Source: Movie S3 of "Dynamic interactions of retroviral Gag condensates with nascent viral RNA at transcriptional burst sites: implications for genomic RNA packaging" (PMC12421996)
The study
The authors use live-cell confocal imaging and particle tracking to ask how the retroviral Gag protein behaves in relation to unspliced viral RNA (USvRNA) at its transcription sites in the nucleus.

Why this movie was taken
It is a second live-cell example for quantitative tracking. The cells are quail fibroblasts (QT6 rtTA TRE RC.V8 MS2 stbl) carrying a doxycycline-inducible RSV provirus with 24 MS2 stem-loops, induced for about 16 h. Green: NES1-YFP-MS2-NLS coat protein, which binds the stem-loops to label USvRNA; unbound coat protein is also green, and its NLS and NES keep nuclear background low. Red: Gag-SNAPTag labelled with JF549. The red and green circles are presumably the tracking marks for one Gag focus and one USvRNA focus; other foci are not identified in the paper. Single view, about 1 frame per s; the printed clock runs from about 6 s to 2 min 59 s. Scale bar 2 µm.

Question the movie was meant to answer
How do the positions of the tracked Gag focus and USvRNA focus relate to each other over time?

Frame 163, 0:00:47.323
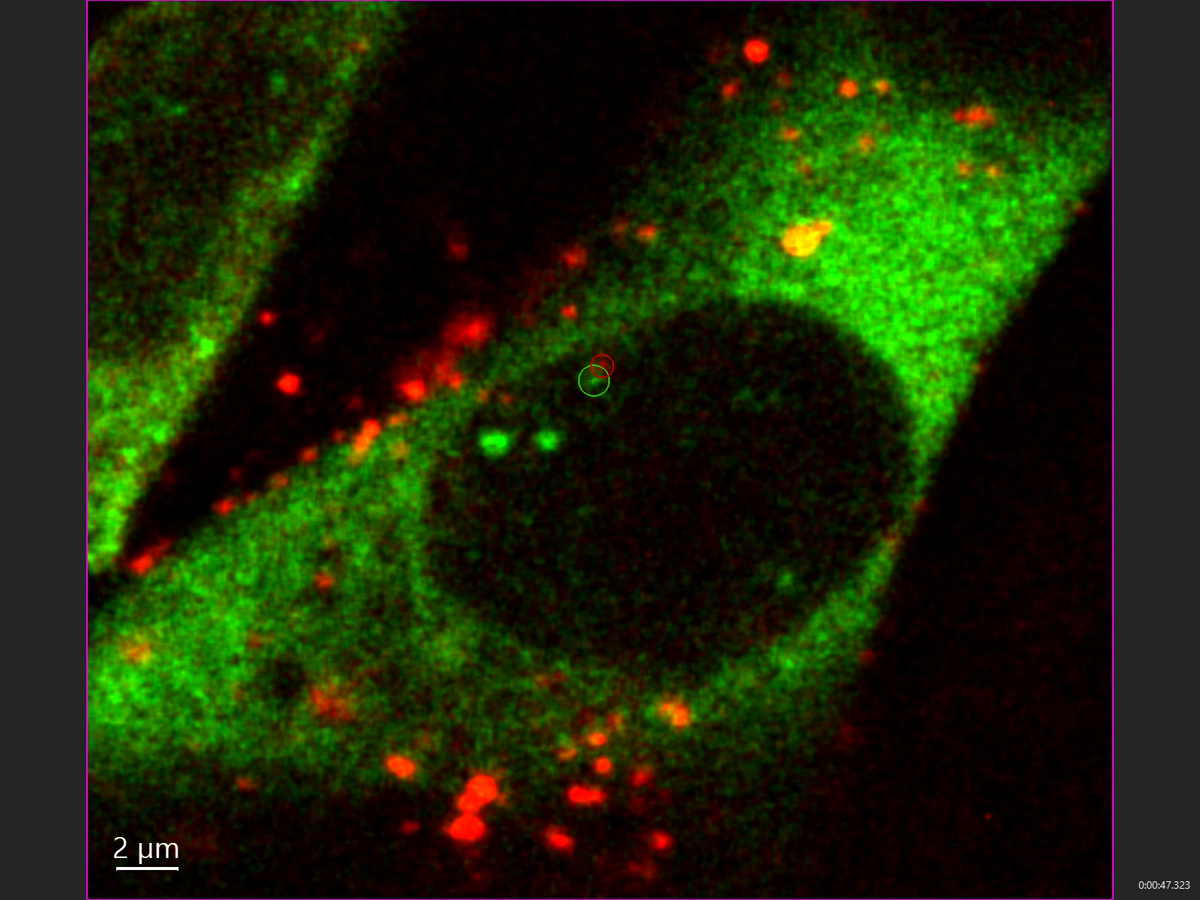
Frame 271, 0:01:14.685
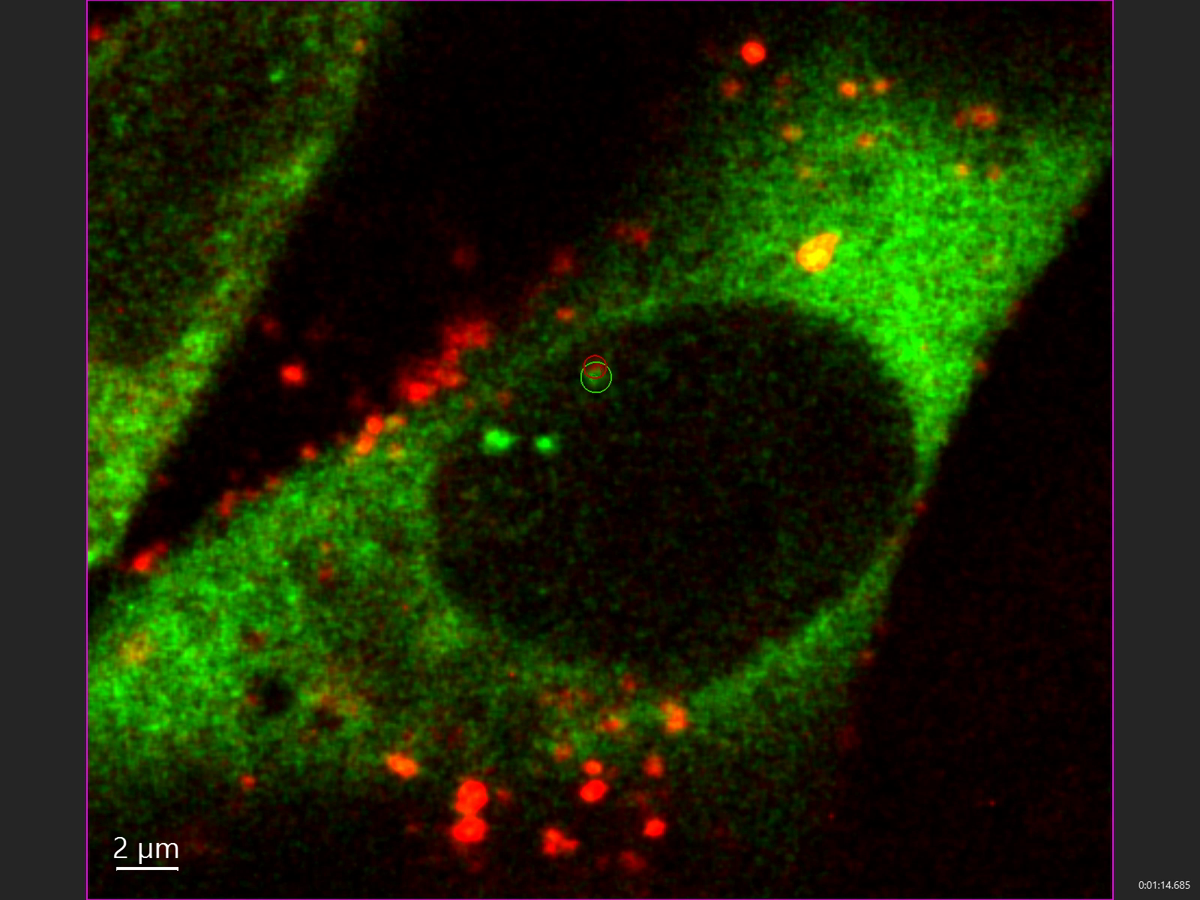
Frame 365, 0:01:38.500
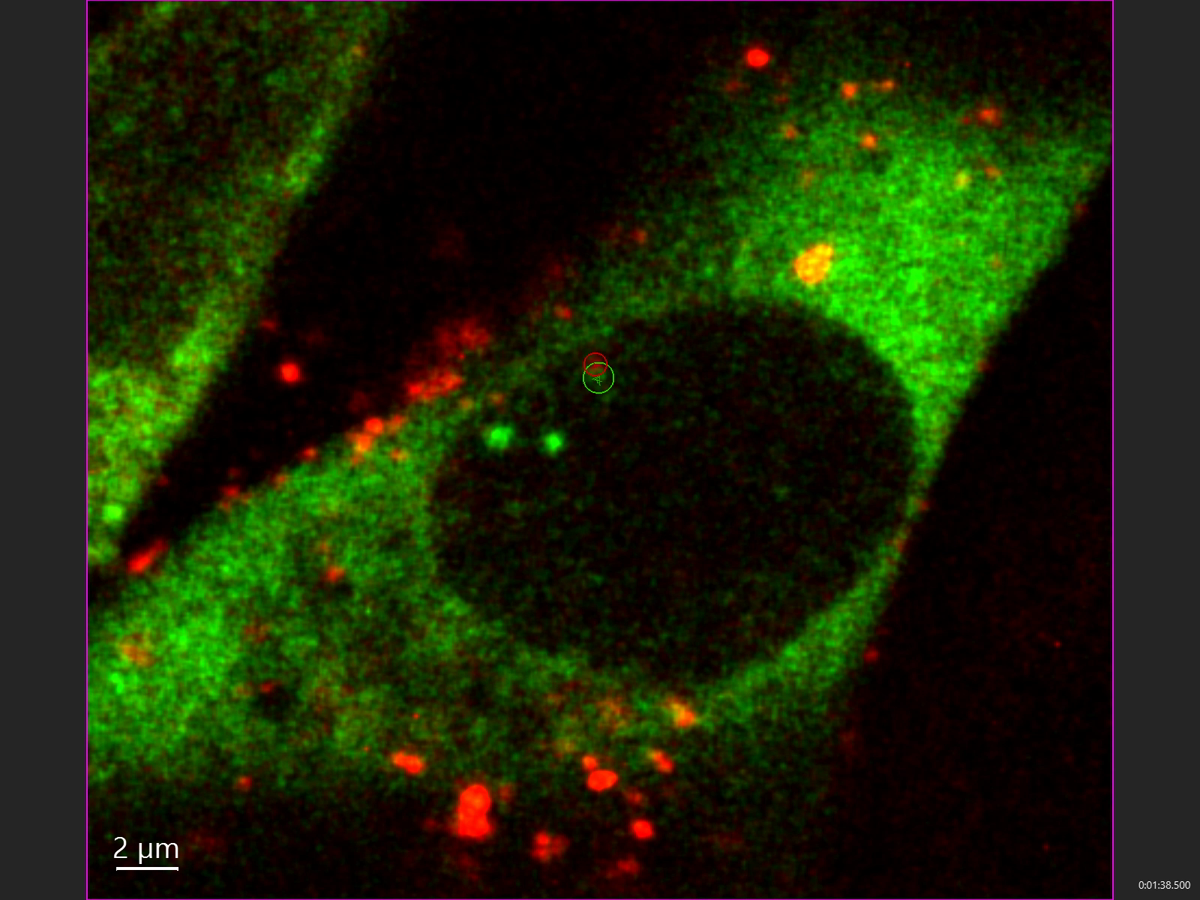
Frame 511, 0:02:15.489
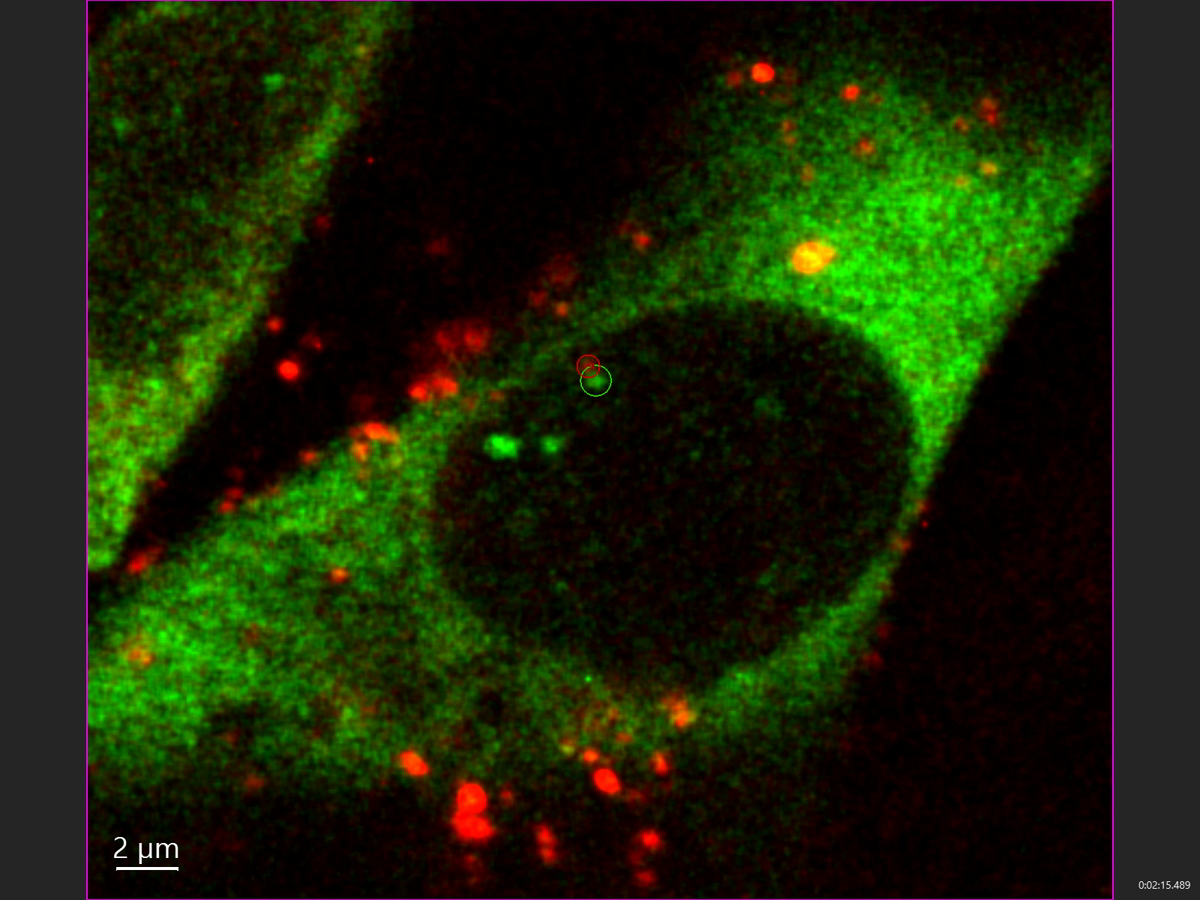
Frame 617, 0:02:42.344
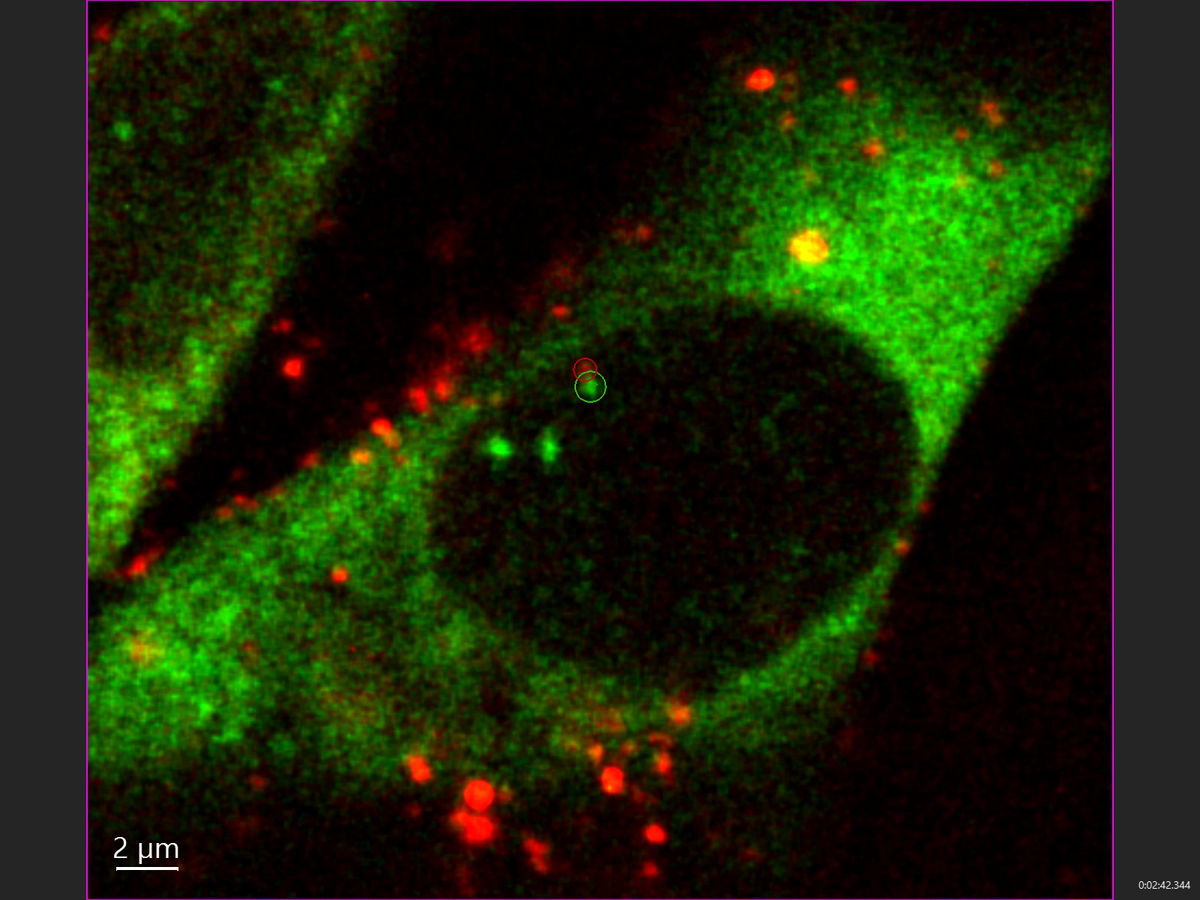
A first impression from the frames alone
Two Gag-coat-protein complexes touch, part, rejoin, and slowly round into one body. Seen: after a brief earlier contact, the pair joins at about 0:31, passes from dumbbell to pear, and is nearly round by about 2:42, keeping both labels. Established: RSV Gag and its RNA form condensates in vitro (PMC11769450). Inference: rounding over about two minutes fits coalescence of viscous ribonucleoprotein condensates. The earlier failed contact suggests an interface barrier or a surface coat. Fusion of Gag-bearing endosomes, or rotation of two stuck particles, could look similar.

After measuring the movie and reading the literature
Two viral protein clumps join and partly round
In the cytoplasm of one cell, one pair of retroviral Gag protein clumps joined and became more compact over about two minutes, but a single optical plane cannot exclude that the pair partly turned out of view, and a second touching pair in the same cell came apart again.

Rous sarcoma virus Gag forms dense bodies in cells. If fluid, they should merge and round up. The first reader saw this beside the nucleus in Movie S3. The decisive tests, a three-dimensional view, unsaturated Gag intensity and a membrane marker, cannot be made on this file. What follows rests on one event in one cell.

The joining is real in projection. A large and a small body are separate from 0:06 to 0:30, apart from brief frames when they abut below the resolution limit. From 0:31 they are one dumbbell and are not seen to part again. The small lobe leaves focus at 0:34-0:37 and is broadly joined when it returns. It then recedes: protrusion falls from about 0.6 to 0.2 µm and aspect ratio from about 1.6 to 1.2, with a time constant of 37 s to an incomplete plateau or 86 s if full rounding is assumed.

'Nearly round' is too strong. Sharp late frames have aspect ratio 1.25 against 1.09 for the large body beforehand, a knob reappears near 2:20, and blurred frames look rounder than sharp ones. Red is saturated. Coat protein contrast was not above the close surroundings before joining and was after, although green peaks at the centre in both periods.

The same movie supplies a caution. At the cell's lower edge two Gag bodies without obvious coat protein meet, shorten to aspect ratio 1.43 as if merging, and end as two. So 1 of the 2 touching pairs examined stayed joined, and shortening in one plane does not prove fusion. The perinuclear pair differs only in that its protrusion never returns to early values. I put true coalescence at about 60%, a slowly turning stuck pair at 30%, and focus or saturation at 10%. Whether the bodies are condensates or Gag-filled endosomes is untested; centre-filled green mildly favours condensates. A surface barrier is not supported.

None of 5 other movies gives a clear repeat. Movie S6 has an ambiguous rounding body and an approach that parts; Movie S4 has neighbours that stay apart.

In the passages and figures I opened, the paper treats only the nuclear foci of this movie. It does report fusion of nuclear Gag-Med26 foci at 10 min sampling, and PMC11769450 describes cytoplasmic Gag as condensates with fast exchange. Fusion is therefore expected. What is left as new is a second-by-second shape record of one cytoplasmic pair, and a hint, no more, that relaxation is slow and incomplete.

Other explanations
1. Two stuck bodies turning slowly towards the optical axis, about 30%. For: lobe out of focus at 0:34-0:37, knob reappearing at 2:20, late area compatible with one hidden sphere, and the lower Gag-only pair, whose AR fell from 2.1-2.3 to 1.43 (105-120 s), rose to 1.6-1.7 and ended as two bodies (its segmentation also picks up a small neighbour). Against: the tracked pair's protrusion never returned to early values in over 2 min.
2. Fusion of Gag-bearing endosomes or lysosomes, about 18% overall (the remainder of the 60% for true fusion). For: size, perinuclear site, no membrane marker. Against: green is centre-peaked, not a rim; a filled multivesicular body would look the same.
3. Mostly focus or display saturation, about 10%. For: AR tracks sharpness. Against: the two bodies form one object from 0:31 at thresholds 90, 130 and 180.
4. Interface barrier at first contact: not testable.

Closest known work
Nearest: PMC12421996 itself (opened). Same protein and cell type; fusion of Gag-Med26 foci, but nuclear, complementation-tagged and sampled every 10 min, with no relaxation curve. Left as new: a one-second shape record of one cytoplasmic pair.
PMC11769450 (opened): RSV Gag-RNA condensates in vitro; PEG conditions more permissive of fusion; half-times 62-76 s and mobile fractions 33-38% with RNA; says earlier in-cell FRAP showed very fast Gag exchange and that Gag structures behave as condensates in nucleus, cytoplasm and plasma membrane. No cytoplasmic fusion time course in the passages read. The earlier in-cell paper it cites was not opened.
PMC7157774 (opened): live Gag and MS2-labelled viral RNA in QT6 cells, with cytosolic RNA foci and a no-stem-loop control; no fusion in the passages read.
PMC12193034: abstract only.

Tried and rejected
Conservation of Gag intensity: red saturated. Conservation of coat protein: uneven background, pre-joining excess near zero. Rim test for a vesicle: red saturated; green centre-peaked, does not exclude a filled vesicle. Same measure on a second touching pair: it also shows AR falling, then recovering, so AR alone cannot prove fusion. Repeats in S1, S4, S5, S6, S9: none clear. Whether the joined body is visible in Movie S4 was not resolved; its crop is centred on the nucleus. Interface barrier: contact unresolved.

